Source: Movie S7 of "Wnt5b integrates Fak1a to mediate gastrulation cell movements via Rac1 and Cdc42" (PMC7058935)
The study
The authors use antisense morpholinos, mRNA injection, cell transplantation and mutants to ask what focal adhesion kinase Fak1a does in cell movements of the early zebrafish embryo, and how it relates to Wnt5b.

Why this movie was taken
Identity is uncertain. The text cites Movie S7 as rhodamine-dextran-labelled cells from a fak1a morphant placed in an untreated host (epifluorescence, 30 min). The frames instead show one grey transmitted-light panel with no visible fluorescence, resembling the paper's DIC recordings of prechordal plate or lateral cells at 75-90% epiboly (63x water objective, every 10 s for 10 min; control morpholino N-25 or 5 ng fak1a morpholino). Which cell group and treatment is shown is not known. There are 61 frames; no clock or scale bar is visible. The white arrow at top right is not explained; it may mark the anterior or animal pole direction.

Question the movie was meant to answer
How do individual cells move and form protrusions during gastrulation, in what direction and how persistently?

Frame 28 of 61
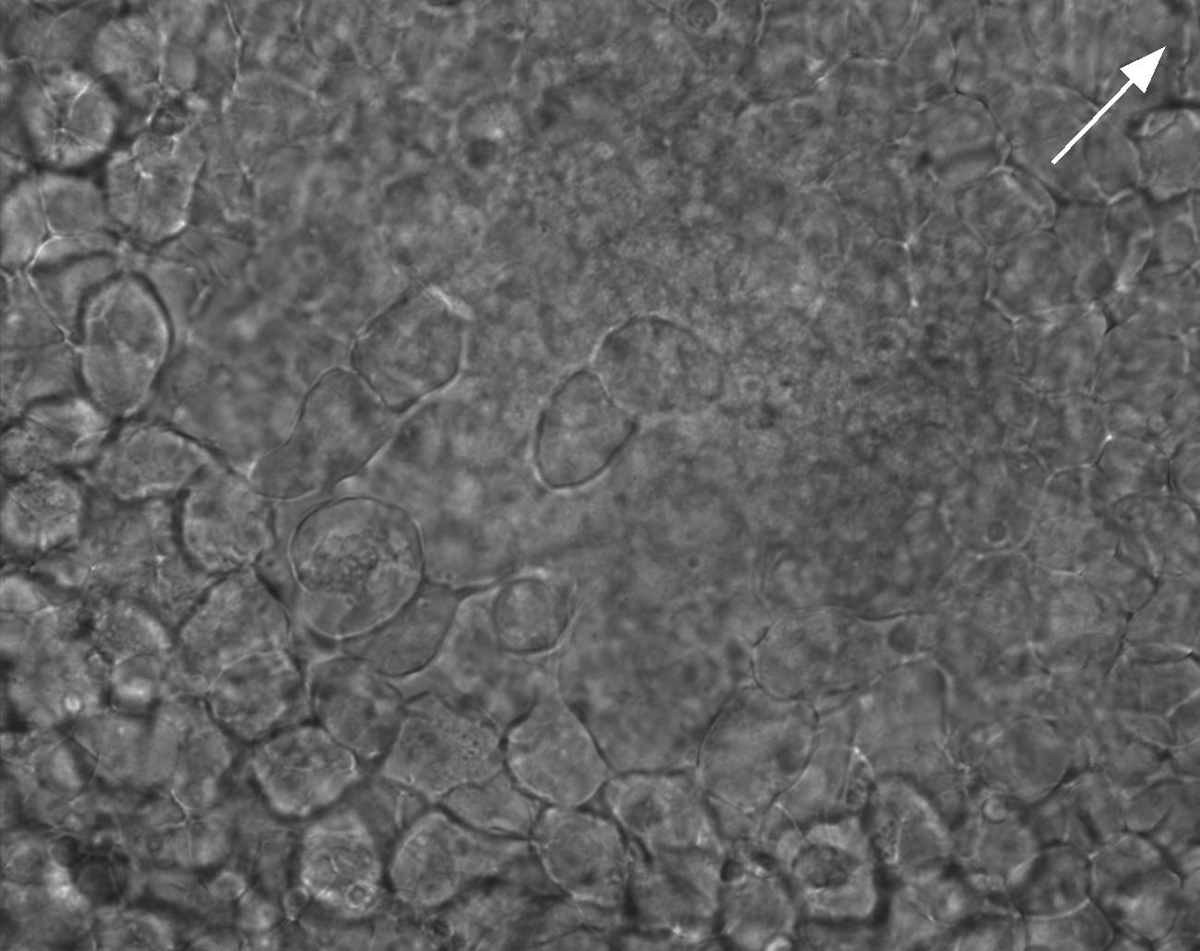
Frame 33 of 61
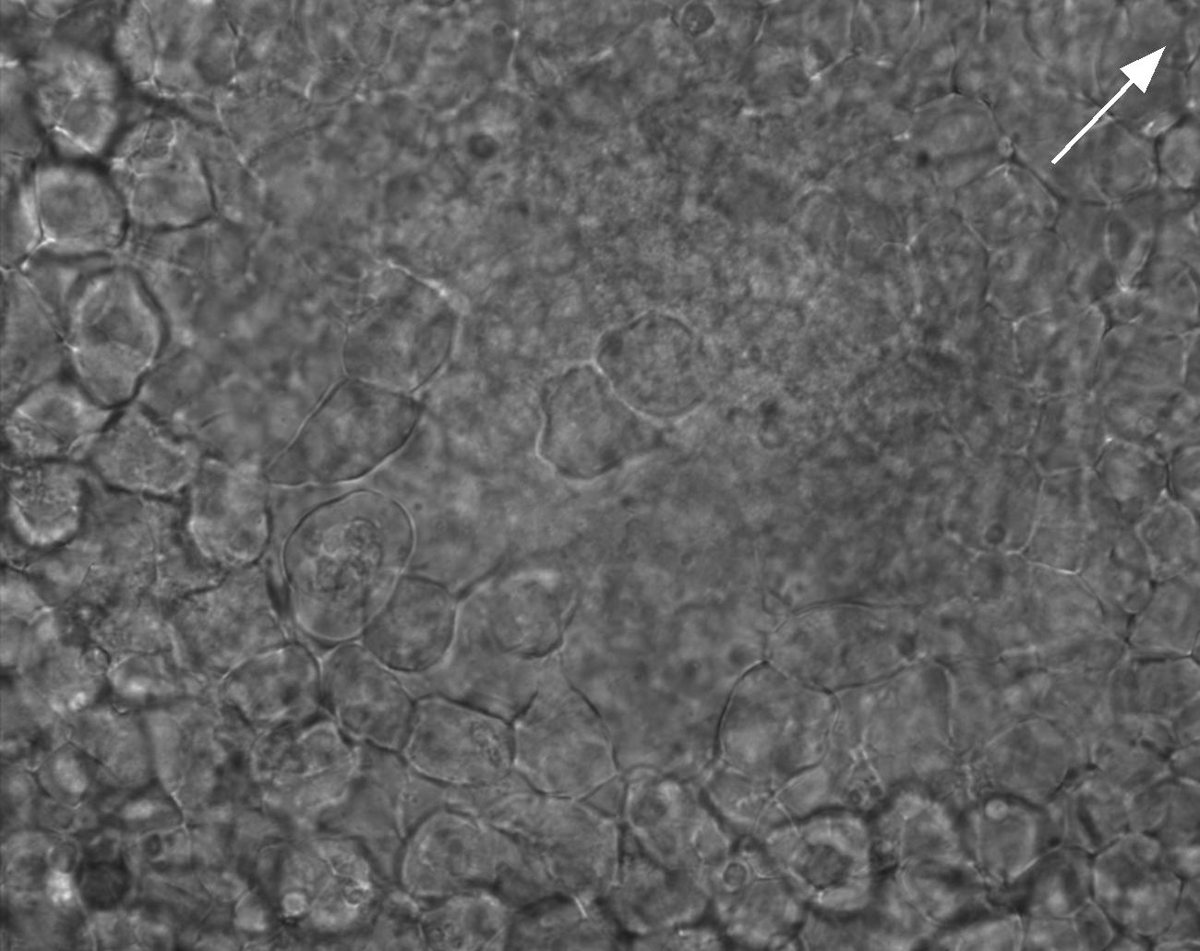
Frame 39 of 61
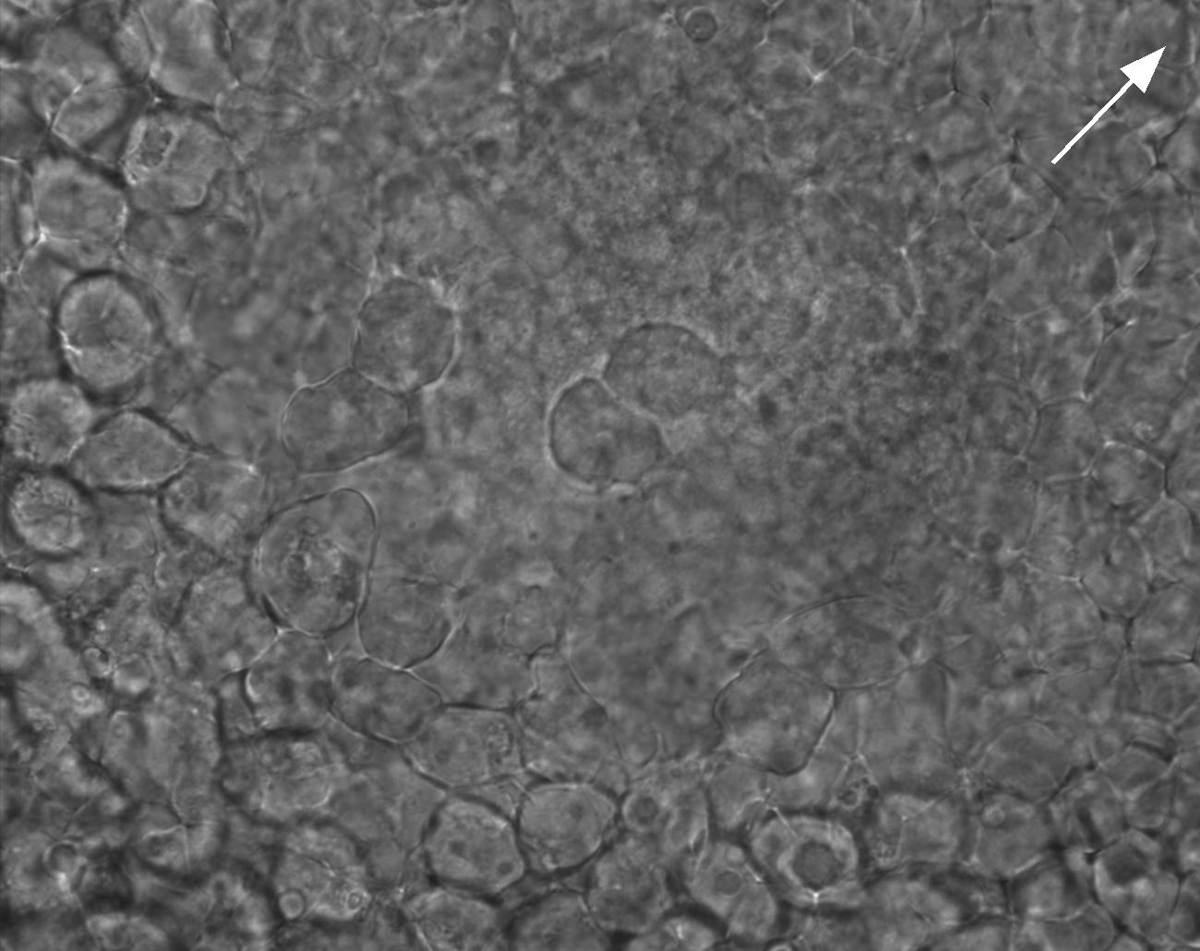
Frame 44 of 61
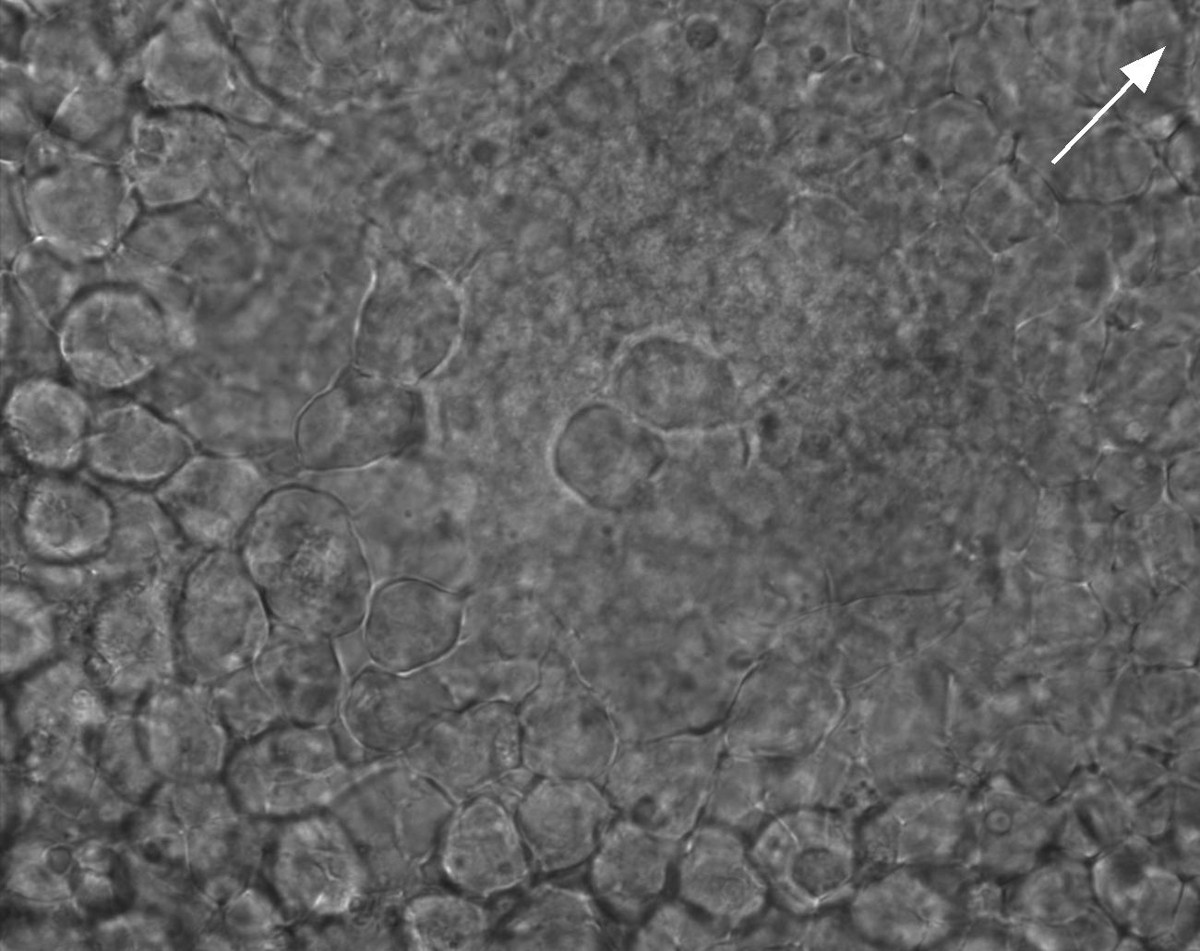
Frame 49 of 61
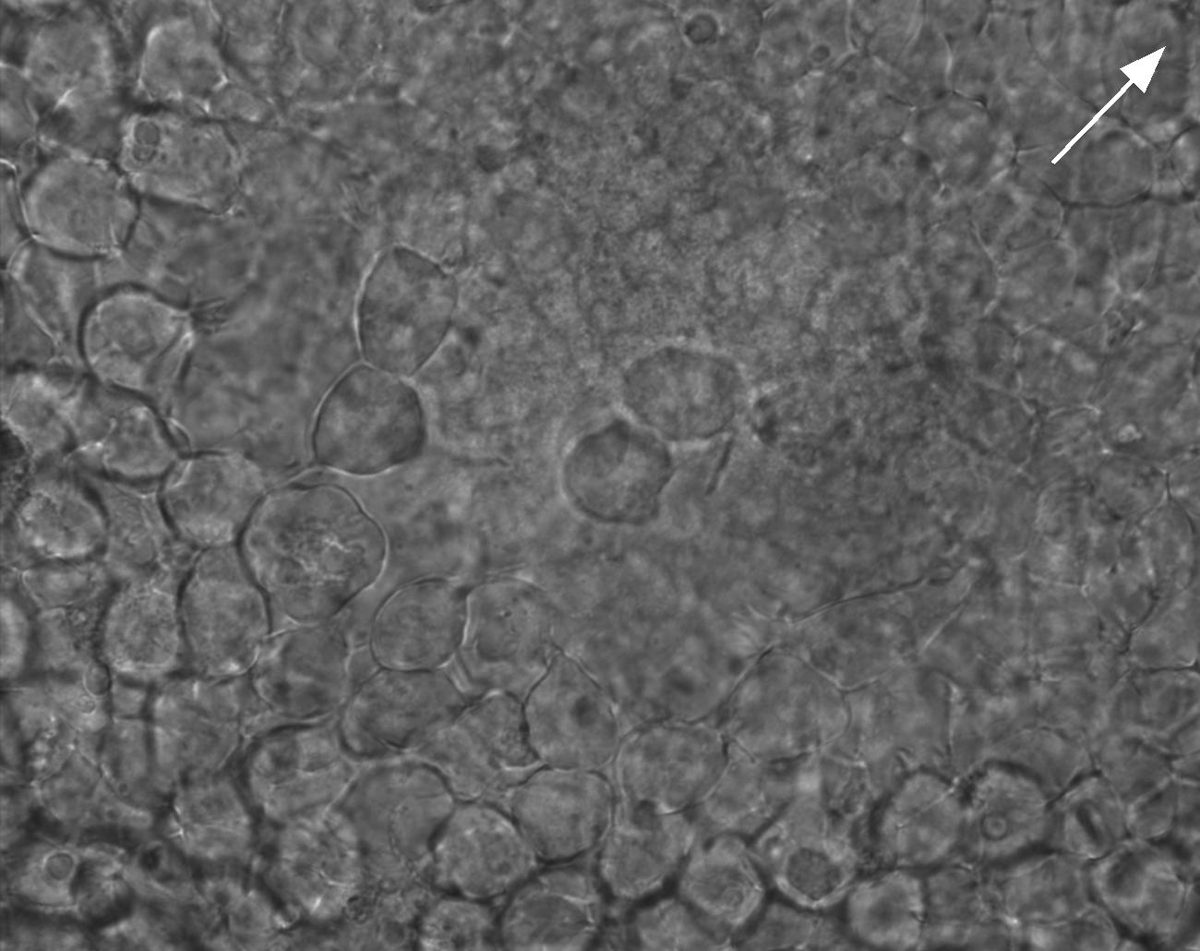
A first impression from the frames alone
The front cell seems to spread when its partner is tethered from behind and to round up when the tether is lost. While the rear cell's tail is held at the margin (about frames 26-33), the front cell carries a crest on its opposite, arrow-facing side. After the tail is lost (by frame 39), the front cell rounds. When a margin cell reaches the same rear cell again (frames 52-61), the front cell flattens and spreads once more. In Xenopus mesendoderm, pulling on cadherin contacts induces protrusion on the opposite side of the cell, and FAK has been implicated in that response. A tension relay across two cells is therefore a plausible guess here, and relevant to Fak1a. The counter-evidence is that the front cell also sharpened two corners around frame 44 with no visible tether, and focus changes affect its edges. Only two tether episodes are seen.

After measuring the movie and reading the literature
Front cell keeps protruding after tail lets go
In the one joined pair examined in a fish embryo, the front cell kept its leading protrusions after its partner's tail let go of the cells behind, so this movie does not support the suggested link between being held from behind and spreading in front.

The tests this idea needs, cutting the tether, measuring force and scoring many pairs, cannot be run on this movie. What can be checked is one pair, one clear release and one confounded recontact.

During gastrulation, lateral mesendoderm cells crawl as loosely joined individuals. The first reader proposed that the front cell of a pair spreads while its partner is held at the margin and rounds up when released, as if tension passed through one cell to the next.

Part of this is there. In frames 26-33 the front cell has a bright crest facing the arrow, and the rear cell has a tail ending at the margin. The tail shortens at frames 35-36 and the rear cell is rounded by 37-39.

The key half did not hold in this one release. At frames 36-38 the crest extends to the left, a spike grows, and two bright corners with filaments last to about frame 44. Bright samples along the whole front were 147 while held, 197 during retraction, 183 with no tail and 122 after recontact. Because one background placement also rose, I claim only that the rim did not collapse. The measure does detect the crest's arrival, from 81 to 157 at about frame 22.

Some results favour the first reader. The arrow-side rim alone fell from 107 to 80, then 93. The cell was slightly less elongated for about four frames, aspect ratio 1.06-1.08 against 1.10-1.15 before. The crest also began soon after the rear cell became pointed. These are small or single events, and they leave a relay possible but unsupported.

The tether calls are uncertain too. The rear cell touches the margin from frame 1; a faint sheet spans the gap at about 39-44; contact is clear by 47-49 rather than 52. Late flattening coincides with a third cell beside the junction. One other pair, lying clear of the margin by eye, also elongates and makes spikes. Drift and sharpness are stable.

The layout matches by eye the lateral control panel of Figure 5, so Fak1a is probably intact and nothing follows about FAK. No other movie viewed has usable pairs. The paper does not discuss tethered pairs in the passages searched. The force idea is known from Xenopus, and zebrafish lateral cells migrate with changing protrusions without mesendoderm neighbours. Crest and tail are seen; the coupling is not supported; the cause is untested.

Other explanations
Tension relay across two cells (about 8%): for, crest onset follows rear-cell elongation, the two overlap in frames 24-34, arrow-side rim falls modestly on release; against, whole-front rim is not lower after release and not higher after recontact. No force measured.
Delayed version (about 4%): the crest could outlast tension; or the faint sheet at 39-44 could mean tension was never lost. Neither excluded, neither testable with one release.
Focus and optics as main cause (about 10%, likely contributor): edges fade and tracing fails at frames 33-34 and 50-61. Drift is mostly below 1 px (largest 1.4) and background sharpness is 27-31, so no large focus or stage jump.
Crowding by the third cell as cause of the late flattening (about 8% as a main driver of the pattern): coincidence in time seen, cause untested.

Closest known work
Nearest opened: PMC11360141 (opened by keyword), Xenopus mesendoderm cohesotaxis, citing Weber et al. 2012: rearward cadherin pulling goes with forward protrusion. Same: the idea. Differs: cohesive explants and a model, where here one pair fails to follow the prediction.
PMC5010735 (opened by keyword): zebrafish lateral mesendoderm, run and tumble with changing protrusions, also without neighbours. Same cell type and behaviour; differs in single transplanted cells.
PMC2913244 and PMC2994655 (abstract openings only): contact-dependent protrusion in neural crest; mixed protrusion types in zebrafish mesendoderm.
The original Weber paper and a remembered alpha-catenin follower paper were not found; leads only. Left as new: nothing supported.

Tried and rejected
Traced spread area: outlines jump at frames 33-34 and 50-61, so area is not used. The angle-time map saturated. Background sectors ranged from 8 to 101 samples and rose late, so late counts and the apparent post-release rise are weak. Numerical matching to Figure 5 was impossible because the figure was not in the sandbox. My first wording, that protrusion was larger after release, was withdrawn because of the background rise.

